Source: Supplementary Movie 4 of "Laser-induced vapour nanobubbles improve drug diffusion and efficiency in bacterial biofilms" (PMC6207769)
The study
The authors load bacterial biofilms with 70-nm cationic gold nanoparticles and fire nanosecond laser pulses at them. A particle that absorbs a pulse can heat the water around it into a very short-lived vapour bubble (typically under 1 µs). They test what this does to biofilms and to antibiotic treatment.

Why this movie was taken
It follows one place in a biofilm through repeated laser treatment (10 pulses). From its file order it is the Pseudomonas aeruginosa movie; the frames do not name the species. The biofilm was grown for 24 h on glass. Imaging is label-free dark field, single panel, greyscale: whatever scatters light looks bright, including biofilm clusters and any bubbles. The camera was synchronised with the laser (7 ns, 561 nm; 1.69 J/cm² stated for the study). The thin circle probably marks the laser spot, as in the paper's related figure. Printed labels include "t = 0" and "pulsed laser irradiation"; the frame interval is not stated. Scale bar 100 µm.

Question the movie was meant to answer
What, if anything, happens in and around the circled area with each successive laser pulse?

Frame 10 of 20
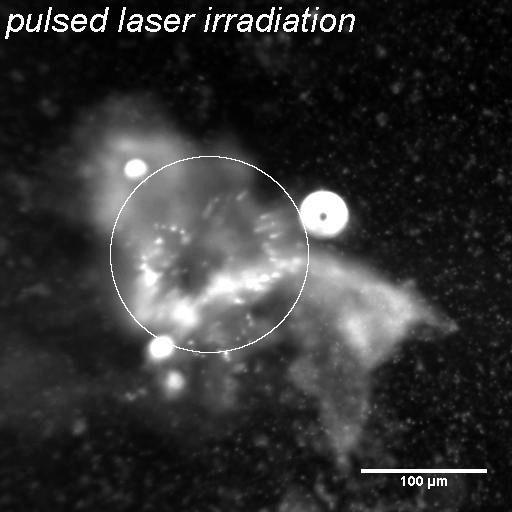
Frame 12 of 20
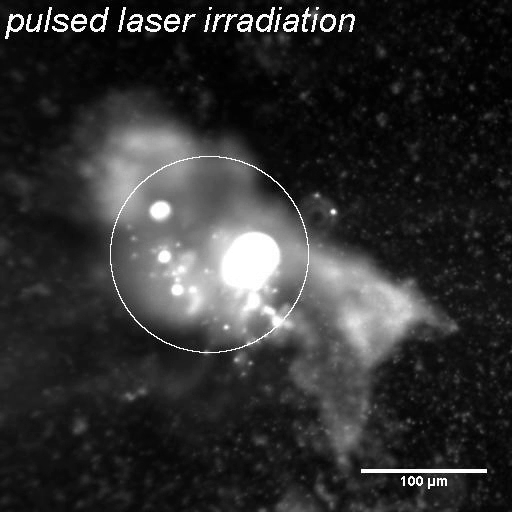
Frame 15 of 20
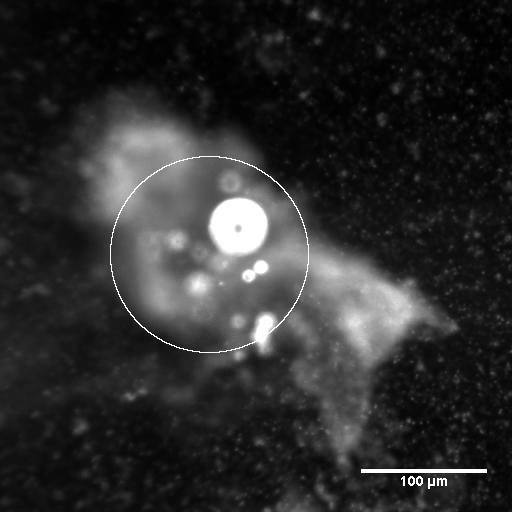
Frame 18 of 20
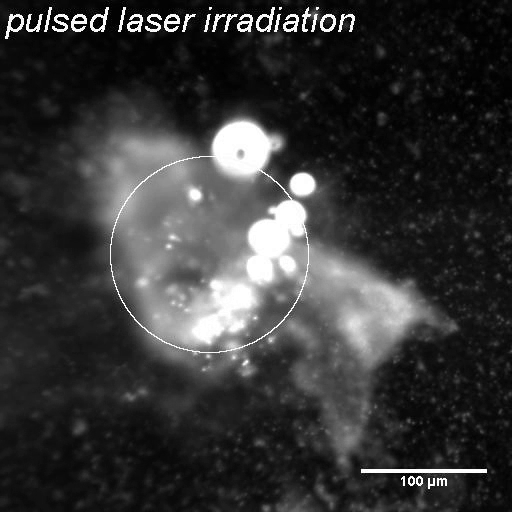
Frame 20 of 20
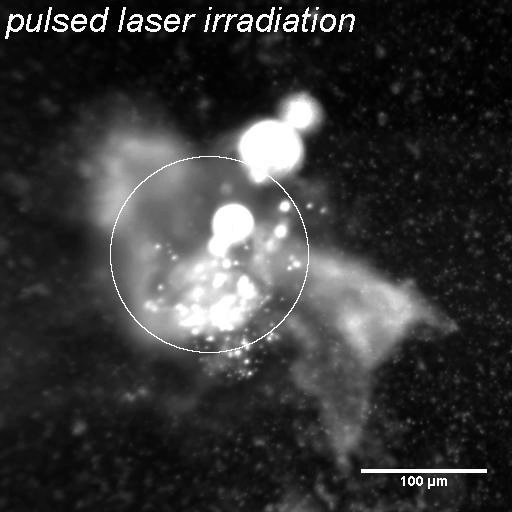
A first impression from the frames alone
Gas bodies sit in apparent contact without merging until the next pulse, suggesting coated interfaces. Frame 13 shows two touching spheres (about 40 and 32 µm), and only the next pulse leaves one of about 47 µm (frames 14-15). In frames 18-19 a chain of several bodies stays in contact with hardly any change. Clean bubbles in water normally merge quickly on contact, and surface films slow both merging and dissolution. P. aeruginosa is known to make rhamnolipid surfactants. My inference is that surfactant, matrix polymer or cells freed by disruption coat the gas and help it persist. Overlap at different depths, or a short frame interval, could mimic this.

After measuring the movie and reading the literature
Neighbouring laser bubbles: contact and coating not shown
After laser pulses in a gold-loaded biofilm, a few gas bubbles look as if they touch without merging, but the clearest pair seems to lie partly at different depths and bubbles cannot be followed across pulses, so neither a coating nor a pulse-driven merger is demonstrated.

The decisive tests are missing. The movie has no depth stack, no stated interval, no stain and no clean-medium bubbles, so true contact, its duration and a surface coat cannot be tested. Bubbles also cannot be followed across pulses: only 1 of 34 bodies in after-frames matches one in the next pulse frame. What can be checked is the geometry.

Close neighbours are uncommon. My automatic split finds 4 adjacent pairs among 34 bodies, in 3 of 9 after-frames, though it misses some small ones. In frame 13, the reader's main example, bodies of about 40 and 31 µm overlap in outline by 5-8 µm. Rigid spheres side by side cannot do this; tangent spheres would need a height difference of 17-23 µm, although saturation could inflate outlines. The smaller body's edge is also softer. This one pair is probably at two depths, so it is poor evidence that bubbles refuse to merge, though oblique contact is possible.

Frame 15 shows one body whose volume is 1.03-1.11 times that of the pair. I first took this as support for a merger. A control weakens it: 4 of 20 pairs of comparable size match some later body, including pairs that do not touch. A merger is plausible, not shown.

The chain of frames 18-19 is the best case for contact. In frame 19 spacing is near tangent and focus similar. Yet members move by up to 9 µm, look smaller and sharpen between the frames, so lasting contact is not shown.

Persistence is mixed. Three large isolated bodies shrink 4-6%, two hardly change, and a small pair shrinks 11-14%. One 14-16 µm body holds its size within two frame pairs, which fits a coat or gas-rich water equally. Some bodies are probably held by matrix or glass, since free ones would rise fast. Only 13 of 34 match their pulse frame, however, and in Fig. 4 the P. aeruginosa bubble is a haze after about 2 s. Holding is therefore an inference for some bodies only.

Movie 5 shows no touching pair. The paper does not discuss lasting gas or merging. PMC9643501 already describes protein-stabilised laser gas bubbles and pulse-driven merging; only the biofilm and gold setting would be new. I rate ordinary neighbours at different depths, held or just met, at about 60%, and a coat at about 25%. A timed depth stack would come first.

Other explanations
1) Adsorbed film (protein, lipid, polymer, cell debris; rhamnolipid only one candidate): about 25%. For: albumin stabilises laser gas bubbles; the frame 19 chain; one 14-16 µm body unchanged frames 10-11 and not shrinking 12-13, against a 2.4-2.9 s estimated lifetime for clean air in saturated water. Against or undecided: interval unknown, local supersaturation possible; other bodies shrink, three large isolated ones 4-6%, small pair 11-14%. Two large ones change little (-2 to +2%: frames 8-9 and 18-19 top). No clean-medium control.
2) Short time in contact, as sole cause: about 5%. Fig. 4 gives about 2 s, but for a single pulse, not this movie.
3) Salt (0.9% NaCl wash; 0.6 M slows merging), gold polymer on the interface, or saturation closing a gap (fits shift with threshold): about 10% together as sole cause, all untested.

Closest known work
Nearest: PMC9643501 (opened). Femtosecond-laser gas bubbles in cell medium contain dissolved air; lifetime 167 ms in PBS, 2.04 s in DMEM, 26.2 s with albumin; later pulses are said to merge and grow them. Same: residual gas, interface film, pulse-driven merging. Differs: no biofilm or gold, bubbles <10 µm, 1 kHz pulses for merging. Left as new: only the biofilm-with-gold setting and tens-of-µm size, with merger and coat both unproven here. PMC11140758 (opened, passages): clean bubbles coalesce in ms; immobilised interface 0.1 s or more; 0.6 M NaCl slows it; millimetre bubbles. PMC6571820 (opened, passages): same group, graphene dots in P. aeruginosa biofilm; passages do not discuss gas merging. Abstracts only, not opened: PMC4291580, PMC7798470, PMC9492780.

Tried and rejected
Volume conservation as proof of merger: matched in 1 pair, but the control gave 4 matches in 20 pairs, so rejected as proof. Tracking across pulses: 1 of 34, failed. Dissolution rate as test of a coat: inconclusive. One body followed over frames 8-13: jumps at 9-10 and 11-12 make identity uncertain; only within-pair constancy kept. Threshold blobs could not separate touching bodies, so circles were fitted. Searches found no direct report of gas merging in laser-treated biofilm.

